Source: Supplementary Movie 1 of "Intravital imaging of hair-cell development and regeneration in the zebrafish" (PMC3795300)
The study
A methods paper on long-term live imaging, by confocal or light-sheet microscopy, of neuromasts, the small sensory organs of the zebrafish lateral line. In the regeneration protocol, hair cells of living larvae are killed with the antibiotic neomycin and the anaesthetised animals are then filmed.

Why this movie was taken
It is an example of tracking single cells in a regenerating neuromast. The larva is double transgenic, Tg[Cldnb:mGFP;SqET4]. Cldnb:mGFP puts GFP on the membranes of all neuromast cells; SqET4 puts GFP in the cytoplasm, strongly in hair cells and weakly in hair-cell progenitors. Both are GFP, shown in one grey channel. Hair cells that were immature during neomycin treatment can survive it. The coloured dots are not fluorescence: the authors added them to mark cells they tracked. One confocal panel, a single focal plane with the cells of interest in focus. The printed clock runs from 0 to 1058 min (the caption says 916 min). No scale bar is visible in the frames checked.

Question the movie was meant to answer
What do the individual marked cells do over time in a regenerating neuromast?

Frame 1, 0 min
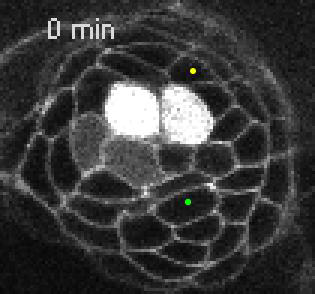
A neuromast is a small mechanosensory organ in the skin. Hair cells at its centre convert water movement into nerve signals, supporting cells surround and lie beneath them, and mantle cells form the rim. Neomycin enters hair cells largely through their mechanotransduction channels, so mature cells die while immature ones, with little transduction, can survive. In zebrafish, supporting cells then replace the losses. Other work shows that some become progenitors that divide once, usually into two hair cells, while other divisions make more supporting cells. Tracking individual cells tests which of these courses each one takes.

At the start the organ has lost most of its hair cells, but its epithelium is intact: Cldnb:mGFP outlines a continuous, concentric mosaic with flattened cells at the edge. Only two neighbouring cells in this plane fill strongly with SqET4 GFP, marking them as hair cells, probably survivors that were immature during treatment. Beside them, two cells have clearly weaker cytoplasmic GFP and two more are barely above background, suggesting progenitors at different stages of commitment. The two tracked cells, on opposite sides of this central group, have dark cytoplasm and no sign of division, so they currently look like supporting cells with no visible hair-cell commitment.

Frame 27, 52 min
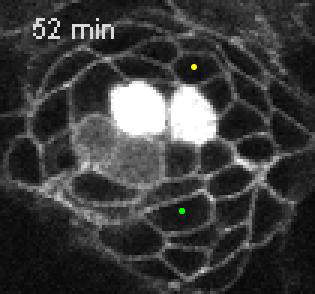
Neither tracked supporting cell has visibly entered the hair-cell pathway or mitosis in this first hour. Both keep dark cytoplasm and a single continuous membrane outline, without the rounding expected of a dividing cell. Regeneration is asynchronous, so they may be quiescent or in an interphase stage that these markers cannot reveal.

The two hair cells persist side by side. Of the two cells with intermediate SqET4 signal next to them, the one nearer the rim changes from elongated to rounder over about the first 25 minutes, then stays undivided. That could be early rounding before mitosis, or simply reshaping against its neighbours. The membrane between these two cells later blurs, more likely because it tilts or drifts out of the focal plane than because the cells fuse. Their cytoplasm brightens slightly at most, too little to show further commitment. Rim outlines also shift, probably partly through a changing optical section.

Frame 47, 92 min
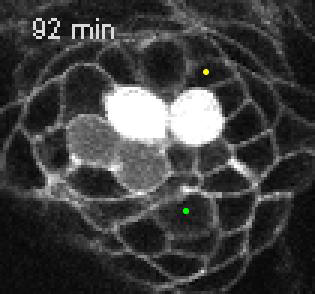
A supporting cell beside the upper tracked cell has very probably entered mitosis. At about 70 min it is a long, dark cell lying in the outer rows; within eight minutes it swells, shortens and becomes a large round cell pressed between that tracked cell and the hair cells, pushing flattened neighbours aside. It is still round and undivided at 92 min. Epithelial cells typically round up for division by stiffening their actomyosin cortex. The plane of focus does not jump at that moment, which makes a cell body simply drifting into view less likely, but only a cleavage would settle it. The tracked cell itself is displaced slightly but stays dark and single.

The lower tracked cell becomes broader and its outline hazier from about 72 min. This may be early rounding or a tilted membrane; its faint grey cytoplasm is more likely out-of-focus light than SqET4 activation.

The two intermediate-SqET4 cells regain a sharp boundary by 78 min, which supports the tilt explanation and argues against fusion. The rimward cell shows a longer profile again from 64 min, but this comes with an abrupt shift of focus, so its shape changes may only be sections at different depths. It does not divide. Both hair cells persist.

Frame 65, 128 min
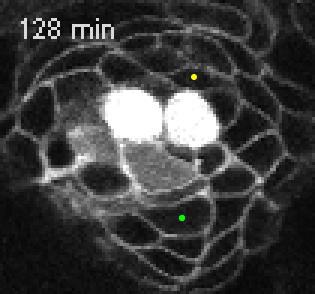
The round supporting cell beside the upper tracked cell divides, so its rounding was mitotic. It stays round until about 108 min, looks pinched at 110 min, and at 112 min two smaller cells lie side by side with a membrane between them, one of them against the tracked cell. It was therefore round for just over half an hour. The daughters blur and flatten among the outer rows within about ten minutes, so their fate cannot be followed here. Mother and daughters show no clear cytoplasmic SqET4 signal, so this was probably an amplifying division making more supporting cells. Other work finds such divisions next to the mantle cells at two opposite poles of the organ, while divisions producing hair cells lie more centrally (PMC6363392).

The upper tracked cell is squeezed aside during the cleavage and then spreads back along the hair cells, still dark and single.

The inner intermediate-SqET4 cell, probably a hair-cell progenitor, broadens beneath the two hair cells from about 104 min, and the very weakly labelled cell beside it narrows to a sliver. The progenitor becomes angular rather than round and shows no cleavage, so it may be enlarging, sliding past its neighbour or presenting a wider section. The other intermediate cell loses its crisp outline, probably by tilting or shifting in depth. The lower tracked cell regains sharp borders and a wedge shape, arguing against the early rounding suggested before. Both hair cells survive.

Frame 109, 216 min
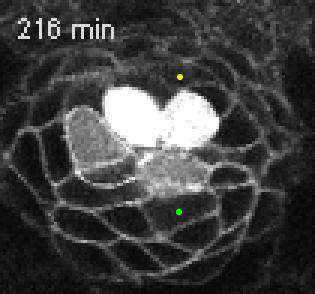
The two intermediate-SqET4 cells hold their position without dividing, while their SqET4 signal climbs slowly: by about a tenth over this interval and by roughly half since filming began. They are still far below hair-cell level. Membrane brightness does not rise with it, so this is probably real reporter accumulation, fitting young hair cells maturing slowly or progenitors still in interphase. The rimward cell is crisply outlined again by 142 min, supporting the earlier reading of tilt or depth shift. The inner one contracts from its angular shape to a smooth oval by about 186 min without a cleavage, so its earlier broadening was probably reshaping or a changed section rather than imminent mitosis.

The lower tracked cell stays single, but from 142 min its cytoplasm is often slightly greyer than its dark neighbours'. This could be the first weak SqET4 expression, or light from the progenitor overlying its blurred border, especially as the focus steps at 138 and 214 min; only sustained brightening would show commitment.

The upper tracked cell stays dark, with no visible division, though its outline is poorly resolved at 216 min as that side loses focus. Both hair cells survive; their apparent contact is probably saturated signal, not fusion.

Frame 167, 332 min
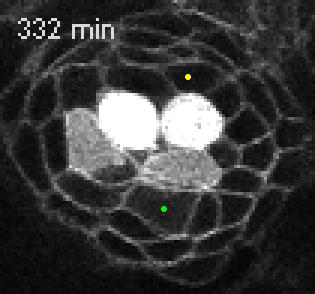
The lower tracked cell is the one changing. From about 274 min it enlarges in this plane, from a wedge under the inner SqET4-positive cell to a broad polygon reaching the outer rows, while the neighbour below it shifts to its side and stands upright. This could be growth before mitosis, neighbour exchange, or a deeper part of the cell entering focus; its angular outline and lack of cleavage mean it has not visibly begun dividing. Its cytoplasm remains slightly greyer than its neighbours' even with sharp borders, so weak SqET4 expression, and a probable progenitor identity, is now more likely than stray light.

The two intermediate cells end modestly brighter and undivided. If that is not a focus effect, SqET4 expression is slowly rising, which fits maturing young hair cells at least as well as progenitors awaiting division.

The upper tracked cell regains a clear outline by 332 min, still dark and single. Both hair cells survive, and the boundary now visible between them confirms they did not fuse.

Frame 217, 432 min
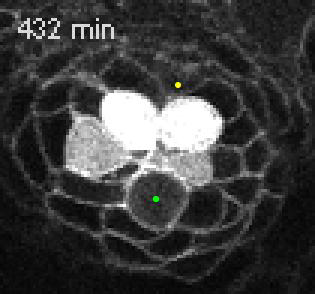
The lower tracked cell has very probably entered mitosis. It stays a broad, angular polygon until about 420 min, is a smooth oval a few minutes later, and by 430–432 min is a nearly perfect sphere with a crisp, closed membrane. It presses into the inner intermediate-SqET4 cell, whose near edge is now indented. Rounding in about ten minutes and indenting a neighbour suggest an active process, in which cortical actomyosin tension and osmotic swelling typically make room for the spindle. The plane of focus jumps at 406 min, but the cell is still angular after that, so the new section does not explain the rounding. No cleavage is visible yet. The earlier enlargement now looks more like growth before division, and the persistent faint cytoplasmic GFP fits a hair-cell progenitor; its clearer grey after 406 min is partly the change of focus.

Neither intermediate cell has divided, and both continue to brighten, perhaps as maturing hair cells. A mostly dark supporting cell between them narrows to a sliver, squeezed or leaving the plane. The upper tracked cell remains dark with no sign of rounding, though its borders blur from 406 min. Both hair cells survive.

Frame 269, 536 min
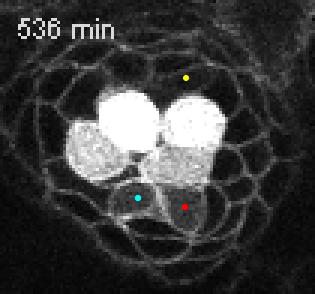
The lower tracked cell has divided, confirming that its rounding was mitotic. It is still one sphere at 444 min, widens at 446 min, is pinched by a cleavage furrow at 448 min, and by 450 min is two complete, membrane-bound daughters lying side by side. Cleavage therefore takes only about four minutes, less than half an hour after rounding began. The daughters start rounded, then flatten against their neighbours as cortical tension presumably falls, and the dented edge of the inner intermediate-SqET4 cell straightens.

Both daughters carry similarly weak cytoplasmic GFP, at least partly inherited from the mother. That symmetry fits a progenitor producing two hair cells, but neither brightens clearly by 536 min, so their fate is unproven. In other neuromast studies, such sisters usually become hair cells of opposite polarity. The broad band between them after 518 min is probably a tilted membrane; they remain neighbours.

The two intermediate cells brighten further without dividing, increasingly favouring maturing young hair cells over progenitors awaiting division. The upper tracked cell stays dark and shows no division, and both original hair cells survive.

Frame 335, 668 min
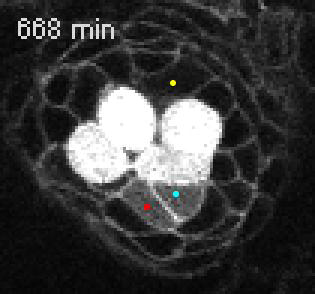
The two daughters swap places in the epithelium, a behaviour known from other neuromast studies as planar cell inversion of young hair-cell sisters. They keep their side-by-side order until about 610 min, more than two and a half hours after division. Then the daughter nearer the rimward SqET4-positive cell slides between its sister and the inner one, while the sister passes along the outer side. The turn is slow at first, then fast: between about 634 and 654 min the pair passes through the stacked arrangement and rotates by roughly 100 degrees, and by 668 min their order is reversed. Their shared membrane turns with them and is sharp again at the end, so the pair rotates while staying in contact. In other work, only about half of sister pairs invert; pairs lacking Emx2 still do so at normal frequency, while losing Notch1a makes the turn less precise (PMC10259515). Hair-bundle polarity is not visible here.

Both daughters also brighten by about half over this interval while neighbouring supporting cells stay dark, strengthening the case for two hair cells. The two intermediate cells brighten further undivided, the rimward one reaching the ceiling of the display, so maturing hair cells is now the best reading. The upper tracked cell remains dark and single.

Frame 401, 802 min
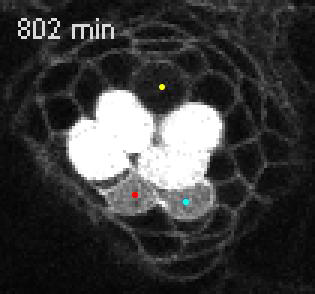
The upper tracked cell has probably begun rounding for mitosis. From about 680 min it presents a broader profile and a slightly greyer cytoplasm, at first partly because the focus changes at 676 min. When the focus jumps back at 772 min and its neighbours are again sharp and dark, it is still large and greyer than they are, so growth and a first weak SqET4 signal are now probable. It is a broad oval at 780 min and nearly circular by 786–802 min, wedged between the two original hair cells, with no cleavage visible. This repeats the lower cell's course before it divided.

The two daughters keep their exchanged order, so the inversion ended after one half-turn. Their shared membrane swings from oblique to nearly upright by about 734 min. By 780 min their contact is short, with the inner SqET4-positive cell pressing in from one side and a dark supporting cell from the other. In other work the sisters' shared junction is longest during the turn and shrinks afterwards (PMC10259515), which fits. Both brighten modestly and equally, consistent with two young hair cells.

Both intermediate cells reach near-saturating SqET4 signal undivided, strongly supporting maturation into hair cells.

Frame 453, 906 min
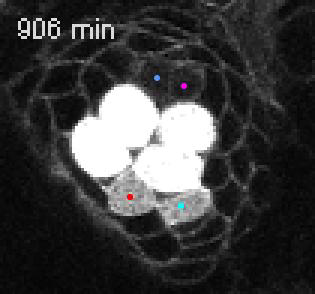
The upper tracked cell has divided, supporting the earlier mitotic reading. One round cell is still present at 812 min and the authors mark two daughters at 814 min; the new boundary is not resolved in this plane, so the cleavage itself rests on their tracking. The daughters start stacked, the inner one wedged between two bright hair cells and the outer one toward the rim. They largely keep this order until about 858 min; then, within about 20 minutes, the inner daughter moves up beside its sister, and they lie side by side from about 878 to 906 min. The pair has turned by roughly a quarter-turn, perhaps beginning an inversion like the first pair's, though simple relaxation out of the crowded wedge or the rocking that young sisters show in other work (PMC7806267) is also possible.

Both new daughters show weak cytoplasmic GFP, about a third above the dark supporting cells, suggesting a hair-cell progenitor origin, but their fate is unproven. The older daughters brighten similarly without reversing order, and the inner intermediate cell is now almost fully saturated, both fitting continued hair-cell maturation.

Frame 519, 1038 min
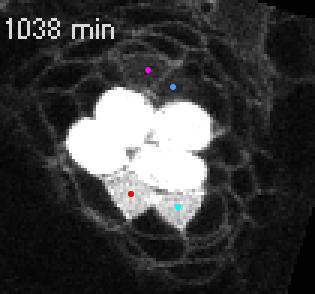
The second pair of daughters completes a reversal of order, which makes a planar cell inversion, like the first pair's, more likely than simple relaxation after division. They stay side by side until about 926 min, are stacked by 934–938 min with the formerly inner sister now nearer the rim, and have exchanged places along the hair-cell cluster by about 950 min. This continues in the same sense as their earlier quarter-turn, so since division the pair has turned through about three-quarters of a circle, whereas inversions in other work rarely exceed a half-turn (PMC10259515). The pair then rocks, becoming stacked again around 980–1000 min before returning to the reversed order by about 1010 min and keeping it at 1038 min. Their outlines are faint at the fastest step, so its path depends partly on the authors' tracking, but a shared boundary is visible at most later times, so the sisters probably stay in contact.

Both carry weak cytoplasmic GFP, which climbs to nearly twice the level of dark supporting cells; this fits early hair-cell commitment but does not prove it, since bright hair cells lie against them. The older sisters keep their order and brighten substantially in parallel, strongly supporting two maturing hair cells. They end tapered toward the rim, with a dark supporting cell between their tips; a bright patch at their contact probably reflects tilted or overlapping membranes.

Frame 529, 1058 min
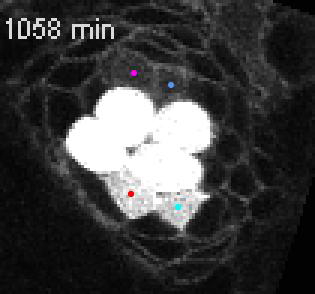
Both sister pairs hold their arrangement for these last 20 minutes, suggesting that they are settling after inversion. The younger sisters keep their reversed order and end with a clear membrane between them, supporting continued contact. Their weak cytoplasmic GFP remains about twice that of dark supporting cells without clearly rising further here, so their hair-cell fate is still unproven. The older sisters stay bright and side by side; the outer tip of one blunts and sharpens again, probably through small shape or focus changes.

Overall, each tracked cell divided once, about six hours apart, and both pairs then exchanged places. The older pair brightened about fourfold over the ten hours after division, making two new hair cells very likely; the younger pair is probably at an earlier stage. The four saturated cells are the two original hair cells and the two intermediate cells, which brightened without visible division. An unmarked supporting cell also divided early, without visible SqET4 signal. Recovery here therefore combines probable maturation of survivors, asynchronous progenitor divisions and probably some renewal of supporting cells.

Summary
Neuromasts recover from hair-cell loss because supporting cells yield progenitors that divide, while immature hair cells that escape neomycin can mature. Here, Cldnb:mGFP shows the epithelium staying continuous while SqET4 reports hair-cell differentiation. Two bright hair cells persist throughout, and two weakly labelled neighbours brighten steadily from the start, reaching near-saturating signal by 802 min without visible division. They are probably maturing young hair cells.

The lower tracked cell enlarges from about 274 min, rounds by 432 min and divides at 448–450 min. Its daughters stay together, exchange places between about 610 and 668 min, and brighten in parallel to the end. The upper tracked cell is round by about 790 min and has divided by 814 min; its daughters exchange places by about 950 min and, after rocking, hold the new order to 1058 min. They remain weakly labelled, at about twice the level of dark supporting cells. Membrane signal does not rise over the same period, so a general gain in image brightness would not explain the SqET4 increase. An unmarked supporting cell also rounds at about 76 min and divides at 110–112 min without visible SqET4 signal, probably making more supporting cells.

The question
The movie answers the question clearly for behaviour and partly for fate. Each marked cell stays in the epithelium, rounds, divides once and yields two daughters that swap positions. The first division is shown at 448–450 min by a cleavage furrow; the second falls at 812–814 min by the authors' tracking, its new boundary unresolved. The swaps appear at 610–668 and 926–950 min, the second relying more on tracking because outlines are faint.

The older daughters brighten about fourfold by 1038–1058 min, so both very probably become hair cells. The younger pair has only weak SqET4 signal, so its fate is unresolved. Hair bundles, innervation and function are not visible, and a single plane could hide other events.

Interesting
The two sister pairs turn differently. The first waits about 160 min after division and makes one half-turn. The second makes a quarter-turn within about 65 min, swaps at about 115–135 min, and so turns through roughly three-quarters of a circle in the opposite sense. In other work rotation typically starts about 100 min after birth, varies widely, shows no preferred direction and starts earlier without Notch1a (PMC10259515), so both delays may be ordinary variation; birth in the crowded wedge between hair cells might explain the extra quarter-turn. The exchanges are fairly certain, but two pairs cannot establish a cause. Volumetric imaging of many pairs, comparing wedged and unwedged births, would test it.

Weak SqET4 signal may precede division by very different intervals: from between about 142 and 216 min in the lower cell, at least four hours before it divides, but only from about 700–772 min in the upper one, less than two hours before. Commitment may therefore not be tied to a fixed cell-cycle time. Confidence is low, given stray light and focus shifts; a nuclear *atoh1a* reporter with a cell-cycle reporter would help.

The two intermediate cells start side by side and brighten in parallel, so they may be sisters from a division before filming. This is a guess, since both could equally be unrelated survivors. Filming from before neomycin, with photoconverted hair cells, would distinguish these.

